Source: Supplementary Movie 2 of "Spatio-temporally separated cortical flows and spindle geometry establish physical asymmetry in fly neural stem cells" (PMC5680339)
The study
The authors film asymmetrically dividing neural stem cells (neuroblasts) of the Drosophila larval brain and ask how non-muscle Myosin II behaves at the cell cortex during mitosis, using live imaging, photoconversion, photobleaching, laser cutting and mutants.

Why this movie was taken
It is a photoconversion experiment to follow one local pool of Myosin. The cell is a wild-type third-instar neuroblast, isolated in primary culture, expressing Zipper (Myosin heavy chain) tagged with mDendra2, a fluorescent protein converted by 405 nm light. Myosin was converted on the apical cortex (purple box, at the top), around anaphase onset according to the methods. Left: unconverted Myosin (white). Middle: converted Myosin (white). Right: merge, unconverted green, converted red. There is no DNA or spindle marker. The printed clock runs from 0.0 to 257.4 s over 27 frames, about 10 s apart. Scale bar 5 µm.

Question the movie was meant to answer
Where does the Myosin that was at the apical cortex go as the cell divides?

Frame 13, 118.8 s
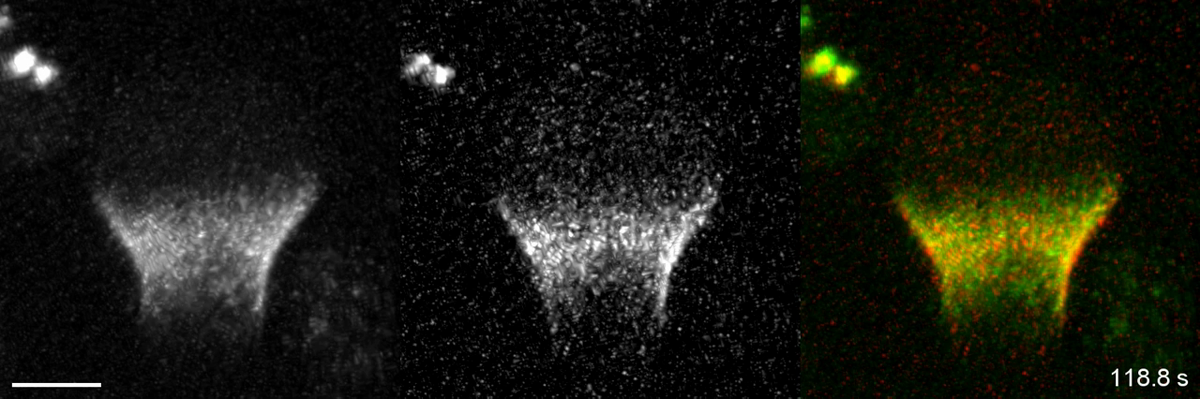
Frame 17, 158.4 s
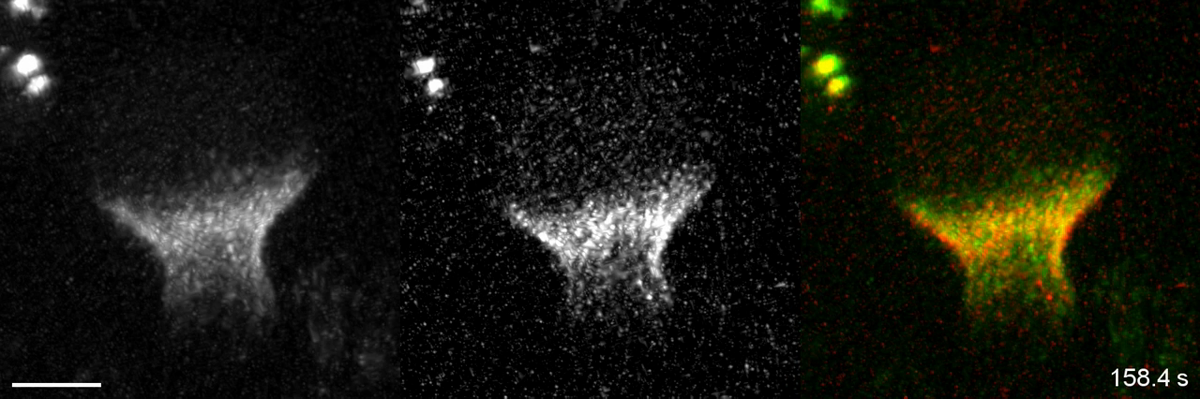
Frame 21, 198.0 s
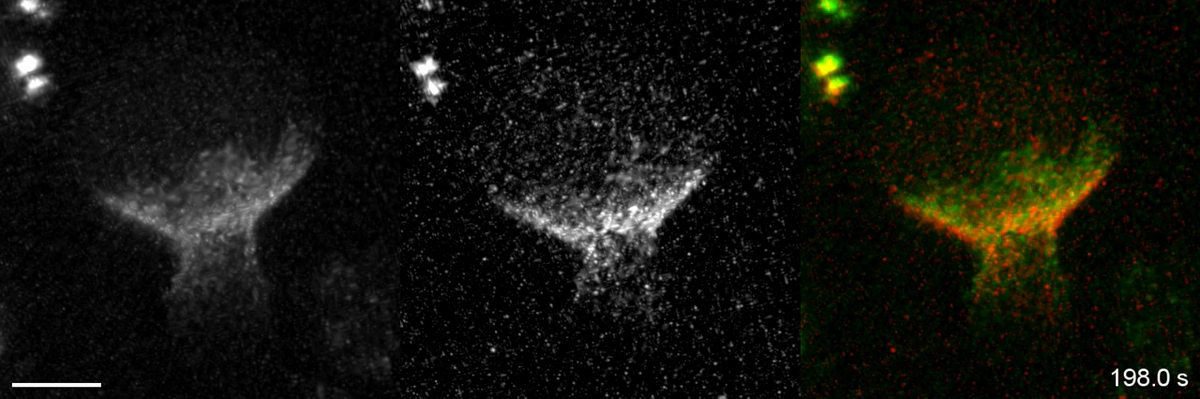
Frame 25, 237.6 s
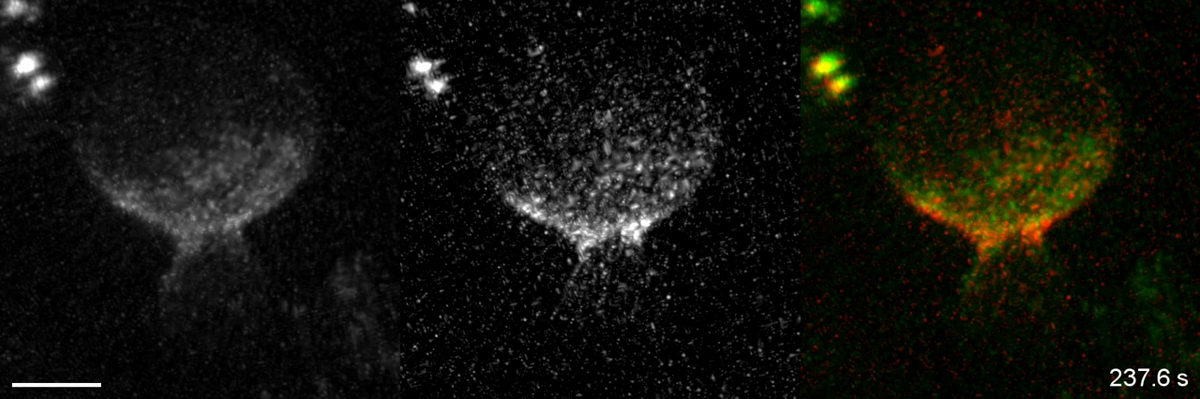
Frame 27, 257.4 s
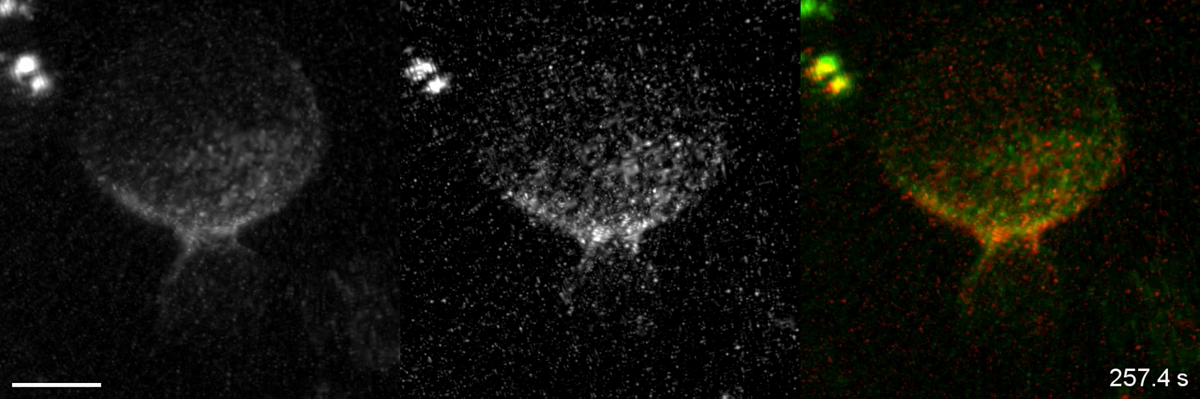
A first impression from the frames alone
A persistent Myosin focus sits within the returning field and briefly condenses into a star-like cluster. Seen: an arch-shaped converted patch is present apical to the furrow at 178-188 s. A patch remains within roughly a micrometre of that place, becomes a bright cluster with short spiky extensions at about 218 s, loosens at 228 s and spreads by 238 s. Unconverted Myosin is patchy there too. Inference: a simple outflow front should keep moving away from the furrow. A nearly stationary patch that condenses and disperses suggests local recruitment or a pulse of cortical contraction that organises the returning cortex. Established knowledge: pulsed actomyosin foci occur in other cell types.

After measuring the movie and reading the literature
Myosin patch briefly flares as it leaves furrow
In one dividing fly neural stem cell, a patch of the motor protein Myosin lying behind the front that spreads back from the closing furrow brightened once, for a single 10-second frame and in both colour channels; whether this is a true local burst or overlapping layers in the flattened image cannot be settled.

What this file cannot tell comes first: the movie is a projection with no depth, actin or Rho signal, so the cause of the event cannot be tested. It is one event in one cell.

Late in this division the Myosin gathered at the furrow spreads back over the large daughter cell. The first reader noticed a patch a few micrometres apical to the neck that seemed to stay put, gather into a star at 218 s and disperse.

The bright moment is real. Both pools peak at the same place in frame 23 while the mirror position stays flat. It is the strongest coincident two-channel transient of the movie at three scales; pairing the channels at wrong times matches it in 1, 0 and 0 of 24 shifts, and injected spots of similar size are found in 39 of 40 trials. Two results count against a special meaning: in the converted channel alone it is not exceptional, and the Gap43 membrane movie shows two-channel transients of similar or larger score. Moving or overlapping bodies can therefore produce such an event.

The description needs correcting. Signal rises 37% and 22% and then falls, with no depleted ring and no shrinkage. The star shape is not shared by the channels. The arch at 178-188 s lies about 1 µm away and cannot be linked to the focus. The field is not stationary: its front moved about 3 µm apically before stalling above the focus.

I read the field as Myosin efflux from the ring, with one brief local flash inside it. The efflux is well supported; the flash as recruitment is inferred, at 45%, against 35% for a projection effect or moving body. Nothing measured supports a contraction that organises the cortex, though those tests are weak at 10 s.

Movie 1 shows a converted patch leaving the ring and fading as it creeps away. Movie 3, the only other testable Myosin movie, shows no clear flash (0 of 1) but ends early.

The source paper's passages, Fig. 2 and Supplementary Fig. 2, whose panel m scores 27 apical cells as restrained at the equator, do not cover this phase. PMC5569077 describes the efflux, its sliding patches, and flashes when Pebble stays in the cytoplasm. What remains new is one possible flash in one unperturbed cell. One-second imaging with depth and a Rho sensor would settle it.

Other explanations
1) Depth or projection effect, or a moving internal body, 35%. For: maximum projection with 0.65 µm steps; spot near the projected cell centre; Gap43, a membrane marker, gives equally large transients. Against: the right field did not brighten in frame 23 only (converted means 42.0, 49.9, 49.6 for frames 22-24), which excludes a whole-cell focus jump but not overlap of two patches. 2) Advection of discrete ring-derived patches with chance crowding, 15%. For: such patches are known and Movie 1 has one. Against: signal rises and falls with no annular depletion, though a maximum projection does not conserve signal. 3) Contraction that gathers existing Myosin and organises the cortex (first reader), under 5%: no measured shrinkage or inward motion, both weak tests at 10 s. 4) Pure shot noise, under 5%: wrong-time pairing reaches it in 1, 0 and 0 of 24.

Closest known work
PMC5569077 (Montembault 2017; passages opened): nearest. Same cells and stage; Myosin flows out of the ring, discrete patches move toward the pole, Sqh::Dendra conversion at the ring labels the cortex; and 'myosin flashes', pulses of assembly and disassembly, in neuroblasts with Pebble kept out of the nucleus. What is left as new: a possible single flash in one wild-type cell in ordinary efflux, containing both converted and unconverted Myosin. PMC8641948 (passages opened): pulsatile actomyosin and static actin patches in interphase neuroblasts; different stage. PMC5354522 (abstract only): RhoA-driven pulsatory Myosin foci in the C. elegans zygote. PMC10238489 (abstract only): Pebble isoforms controlling Rho1 in dividing neuroblasts; not the same observation.

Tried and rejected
Converted-channel transient alone: not exceptional. Texture tracking for a stationary or converging patch: inconsistent. Spread test for condensation: no change. Shared star shape: absent. Movie 3 flash: none above its own wrong-time null at the two finer scales; at the coarsest its best value (2.76) exceeds that null, but it lies low on the left of the test area rather than as an isolated focus. Gap43 as a negative control for the flash: failed, it gives transients too. Stage drift and a global brightness jump: excluded.

